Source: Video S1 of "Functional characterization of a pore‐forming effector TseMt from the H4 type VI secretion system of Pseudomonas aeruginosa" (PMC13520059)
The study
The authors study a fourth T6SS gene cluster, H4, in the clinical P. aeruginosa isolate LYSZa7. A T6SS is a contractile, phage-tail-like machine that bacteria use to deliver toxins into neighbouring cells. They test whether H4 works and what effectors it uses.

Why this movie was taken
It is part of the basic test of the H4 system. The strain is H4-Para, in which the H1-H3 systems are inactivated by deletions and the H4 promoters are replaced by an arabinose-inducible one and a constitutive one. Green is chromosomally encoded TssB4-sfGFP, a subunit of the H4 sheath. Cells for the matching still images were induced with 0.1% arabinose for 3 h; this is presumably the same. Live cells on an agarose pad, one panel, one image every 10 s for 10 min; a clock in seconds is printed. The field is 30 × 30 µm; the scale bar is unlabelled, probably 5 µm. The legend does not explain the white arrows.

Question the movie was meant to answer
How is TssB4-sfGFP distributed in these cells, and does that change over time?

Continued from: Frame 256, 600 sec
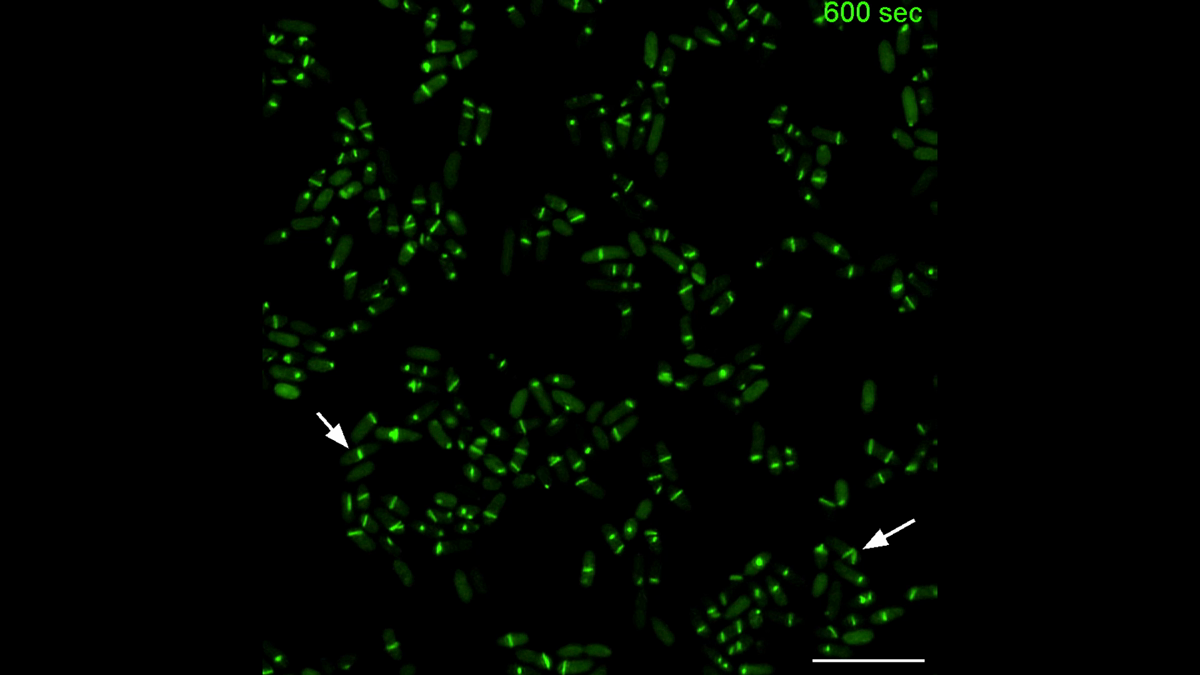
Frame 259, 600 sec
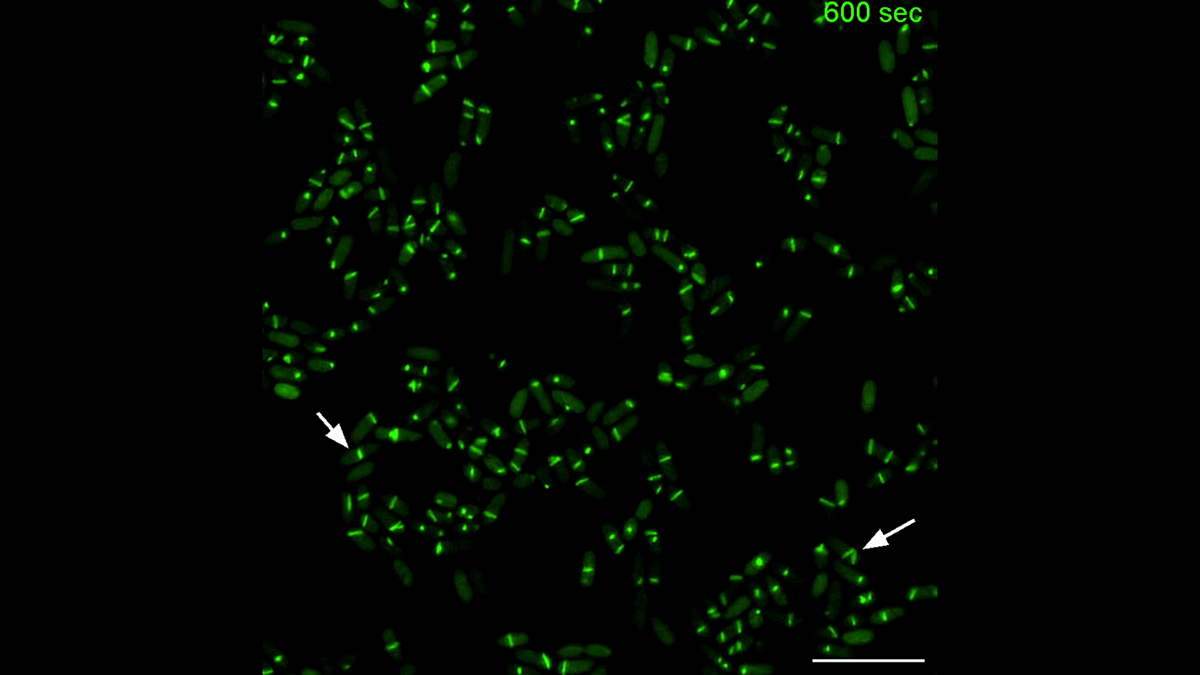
H4 shows no change here, because the clock still reads 600 sec and every TssB4 structure is identical to the last view: this is the final image held, not new time. The unchanged bars and foci therefore add nothing to the evidence that extended sheaths are long-lived.

The answer stands: TssB4-sfGFP is split between cross-cell bars, short rods or foci, and a diffuse pool. Most bars hold for ten minutes, while a few cells build new sheaths, shorten old ones within one 10 s step and then lose or loosen them, without synchrony. Contraction is well supported by lasting shortening with brightening; secretion is not shown.

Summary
The H4 system polymerises TssB4 into sheaths that, in other T6SSs, contract to drive out a toxin-loaded tube and are then dismantled by ClpV. Here TssB4-sfGFP is divided throughout among cross-cell bars (probably extended sheaths), short rods or foci, and a diffuse pool. Most bars hold for ten minutes, while a minority of cells go through parts of a sheath cycle without synchrony. In the left-arrowed cell a second structure appears beside the bar at about 200 s and grows; the old bar shortens abruptly between 360 and 370 s and its remains are gone by 410 s, leaving the newer sheath as the bar seen to 600 s. In the right-arrowed cell, a spot at 240-250 s lengthens to a full rod by about 340 s and stays as a V with the original bar. Near the right edge of the field, one sheath grows from 190 to 260 s, shortens by 330 s and is gone by 450 s. Many compact foci move within cells, so focus changes alone are poor evidence of turnover.

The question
The movie largely answers this. TssB4-sfGFP is unevenly distributed: bars across the cell width, foci near poles or along the cell, and diffuse signal, differing between neighbours (0 s). The distribution changes in a minority of cells: sheaths grow (upper central cluster 80-130 s, right-arrowed cell 250-340 s, large cell near the top left 350-430 s). Bars also shorten within one 10 s step and stay short (lower central group by 220 s, left-hand upper group by 250 s, right edge by 330 s, left arrow by 370 s, right of centre by 400 s). In the cases measured, length falls to about 60-65% and in most the body brightens, which supports contraction over tilt or defocus. Contracted bodies later fade or turn hazy. The movie cannot show secretion or ClpV's role, and 10 s sampling cannot resolve the contraction itself.

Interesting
1. Extended sheaths wait for very different times: 34 of 36 well-isolated starting bars kept at least three quarters of their length for ten minutes, the left-arrowed bar held at least 360 s, yet the right-edge sheath held about a minute. In other T6SSs, anchoring of the far sheath end can hold sheaths extended for up to 10 min (PMC7896307); a trigger, stalling or induced expression could also matter here. I am confident of the persistence, not the cause. Faster imaging at native expression, with and without contact with competitors, would help.

2. A small TssB4 spot stays near the opposite end of the former bar after contraction in the left-arrowed cell (from 370 s) and right of centre (410-450 s). It could be a broken piece, as when *E. coli* sheaths split and contract both ways (PMC6450956). I am fairly sure of the spots, speculative about the cause. Labelling the baseplate with TssB4 and imaging every second would test it.

3. H4 sheaths grow at about 4-5 nm/s here, against 38 nm/s in *V. cholerae* (PMC5511345), and one contracted sheath stayed compact and mobile for over 250 s. Slow growth may reflect limiting TssC4, tube or baseplate parts, and slow clearance limiting ClpV. I am fairly confident of the rates, speculative about causes. Varying the level of each component and measuring growth and clearance would test this.

